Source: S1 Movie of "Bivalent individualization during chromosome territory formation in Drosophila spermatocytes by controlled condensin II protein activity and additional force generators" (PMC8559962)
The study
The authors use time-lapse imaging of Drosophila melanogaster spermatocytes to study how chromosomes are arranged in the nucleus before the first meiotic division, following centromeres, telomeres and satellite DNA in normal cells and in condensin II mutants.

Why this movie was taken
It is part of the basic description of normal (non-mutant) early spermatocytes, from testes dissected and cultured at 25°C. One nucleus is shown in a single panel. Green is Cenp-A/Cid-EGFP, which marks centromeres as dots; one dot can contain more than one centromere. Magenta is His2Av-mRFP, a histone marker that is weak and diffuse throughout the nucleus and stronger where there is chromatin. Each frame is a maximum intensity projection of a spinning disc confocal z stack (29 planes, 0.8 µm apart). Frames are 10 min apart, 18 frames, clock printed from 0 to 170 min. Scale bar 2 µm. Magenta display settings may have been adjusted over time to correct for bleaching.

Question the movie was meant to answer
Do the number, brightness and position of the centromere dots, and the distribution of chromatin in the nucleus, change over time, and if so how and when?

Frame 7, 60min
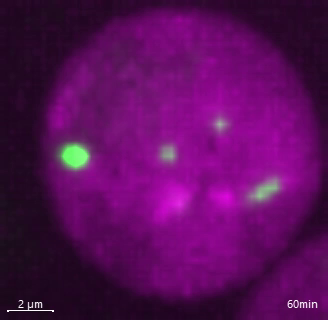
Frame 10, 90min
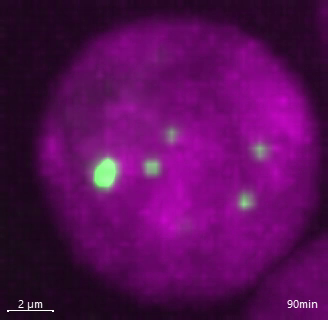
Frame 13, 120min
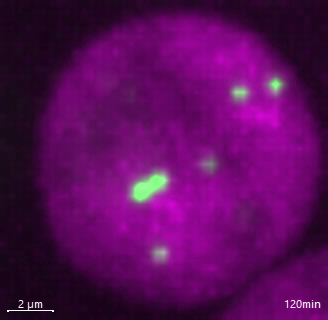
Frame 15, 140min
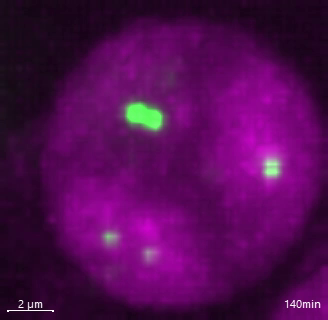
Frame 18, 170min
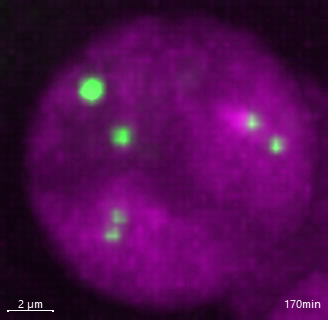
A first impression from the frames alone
The brightest cluster stays two-lobed for about 40 min, then jumps apart and holds at a new spacing. Seen: the two lobes stay roughly 0.7-1.1 µm apart from 100 to 140 min, nearly part at 110 min and join again, then lie about 2.1 µm apart at 150 min and 2.1-2.4 µm through 170 min. Inference: this looks like loss of a short tether followed by restraint from a longer one, rather than steady drift. If these are sex chromosome centromeres, the short link could be heterochromatin contact and the longer one the X-Y rDNA pairing site, but nothing labelled identifies either.

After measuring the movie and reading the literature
Centromere cluster splits in two visible stages
In one fly spermatocyte nucleus the brightest centromere cluster looks double for about 40 minutes and then comes apart within one 10-minute interval; one other filmed separation, of different chromosomes, shows a similar pause and release, so the shape of the event is no evidence for a special sex-chromosome tether.

What cannot be tested comes first: there is one cell, one separation, projected images 10 min apart, clipped centromere signal and no chromosome labels. The cause of the jump is therefore untested.

Before the first meiotic division, spermatocyte centromeres start in a few clusters and come apart as chromosomes take up territories. The brightest cluster here holds X, Y and chromosome 4, according to the authors. The first reader saw it stay double for about 40 min, then jump apart and hold.

That is in the pixels. Fits give 0.45-0.94 µm in 5 of 5 frames at 100-140 min and 2.14-2.40 µm in 3 of 3 frames at 150-170 min, with or without the clipped pixels. A step fits better than a line, and tilt or a linear rise would rarely look like this if views were independent. Against a clean step, the cluster was already lengthening at 60-90 min, and the dip at 130 min may be tilt rather than rejoining.

The suggested cause fares less well. The paper assigns the lobes to XY and to 4; if so, X-Y rDNA pairing cannot link them. In movie S8, the 1 control filmed each minute, chromosome 2 and 3 satellite dots stay near 1.2 µm for about 19 min, reach 3 µm in about 4 min and remain near 3.1 µm to the end of the movie. These chromosomes have no rDNA, and the published 3D trace of that cell later wanders between about 2.5 and 6 µm. A short flat stretch after a step is thus no evidence for a longer tether. Plain fast motion is not excluded either: reported dot speeds allow 2 µm in 10 min, and an autosomal pair in this nucleus closes and reopens to about 1.5 µm.

The best reading is ordinary release from the XY4 cluster, about 70%. A heterochromatin link as the hold is inference. My brightness shares do not fit the XY and 4 assignment neatly: the weaker lobe has about 0.46 of the signal before and 0.31 after, where 0.40 is expected. With clipped peaks I do not rely on this.

In 2 of 2 Cap-H2 mutant movies the satellite dots stretch and re-merge without a clean wide step, and mutant centromeres stay in about two dots. That bears on the proposed mutant test, but not for this cluster's kinetics.

The nearest known result is the source paper itself, which reports the split and plots it at 110 min. What remains new is one distance trace.

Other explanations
(1) First reader's reading: loss of a short X-Y heterochromatin tether, then restraint by X-Y rDNA. About 10%. For: X and Y are joined at rDNA in spermatocytes; both dots lie on or beside a round faint green haze, probably the nucleolus. Against: the authors call the pair XY and 4; a similar step and plateau is seen in 1 of 1 control movie between chr2 and chr3, which carry no rDNA; in that cell the plateau does not last (Fig 6C, 3D distance later wanders to about 5-6 µm). Not excluded: the identity rests on brightness and position, and my brightness shares do not settle it.
(2) Fast motion within a shared territory, no discrete tether. About 15%. For: dots move about 0.03-0.04 µm/s, XY4 with bursts above 0.1, so 2 µm in 10 min is easy; the right-hand autosomal pair goes 1.50, 0.67, merged, 1.46 µm between 120 and 170 min. Against: five short frames then three long ones, but this is a single switch.
(3) Tilt of an already separated pair. About 3%: simulations against, but views are not independent and the nucleus rearranges at 130-140 min.
(4) Saturation, focus or display artefact. About 2%: dark gap clear at 150-170 min; distances robust to clipping.

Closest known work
Nearest: PMC8559962 (source, opened). Same cell and same split (Fig 1A, B); the same kind of kinetics plotted for chr2/chr3 satellite (Fig 6C, Fig 7), not for XY4. What is left as new: only the XY4 lobe-distance trace of this one cell, a pause near 0.5-0.9 µm and a jump to about 2.2 µm. Others, all opened in passages: PMC9359577, chr4 closely associated with the chrXY territory in 72.1% of S5/6 cells (n = 48) and dispersive forces resisted by conjunction spots, later stages; PMC5957430, centromere-pair distances per bivalent around and after NEBD I, and more Cid on Y; PMC10942038 (review), thread-like X-Y rDNA link and chr4 sharing the XY territory; PMC6538143, unpairing from S2b; PMC2562520, condensin II needed for territories; PMC4847790, separase, not relevant here. In the passages read none plots XY4 separation in early spermatocytes.

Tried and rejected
Saturation as cause of the lobes: wing-only fits agree. Duplicate or spliced frames: none. Tilt and linear 3D rise: simulated, unlikely, under independent views. Step special to XY4: not supported, since the one control movie of another locus shows it. Lobe share as proof of an X centromere changing lobes: not accepted. Not rejected: plain fast motion without a tether. S8-S10 distances come from a fixed-threshold spot finder on projections; it scores zero for elongated single dots (e.g. S8 frames 141-148), so onset of lobing there is uncertain; saturation in S8 was not checked. S9 and S10 are read qualitatively only.

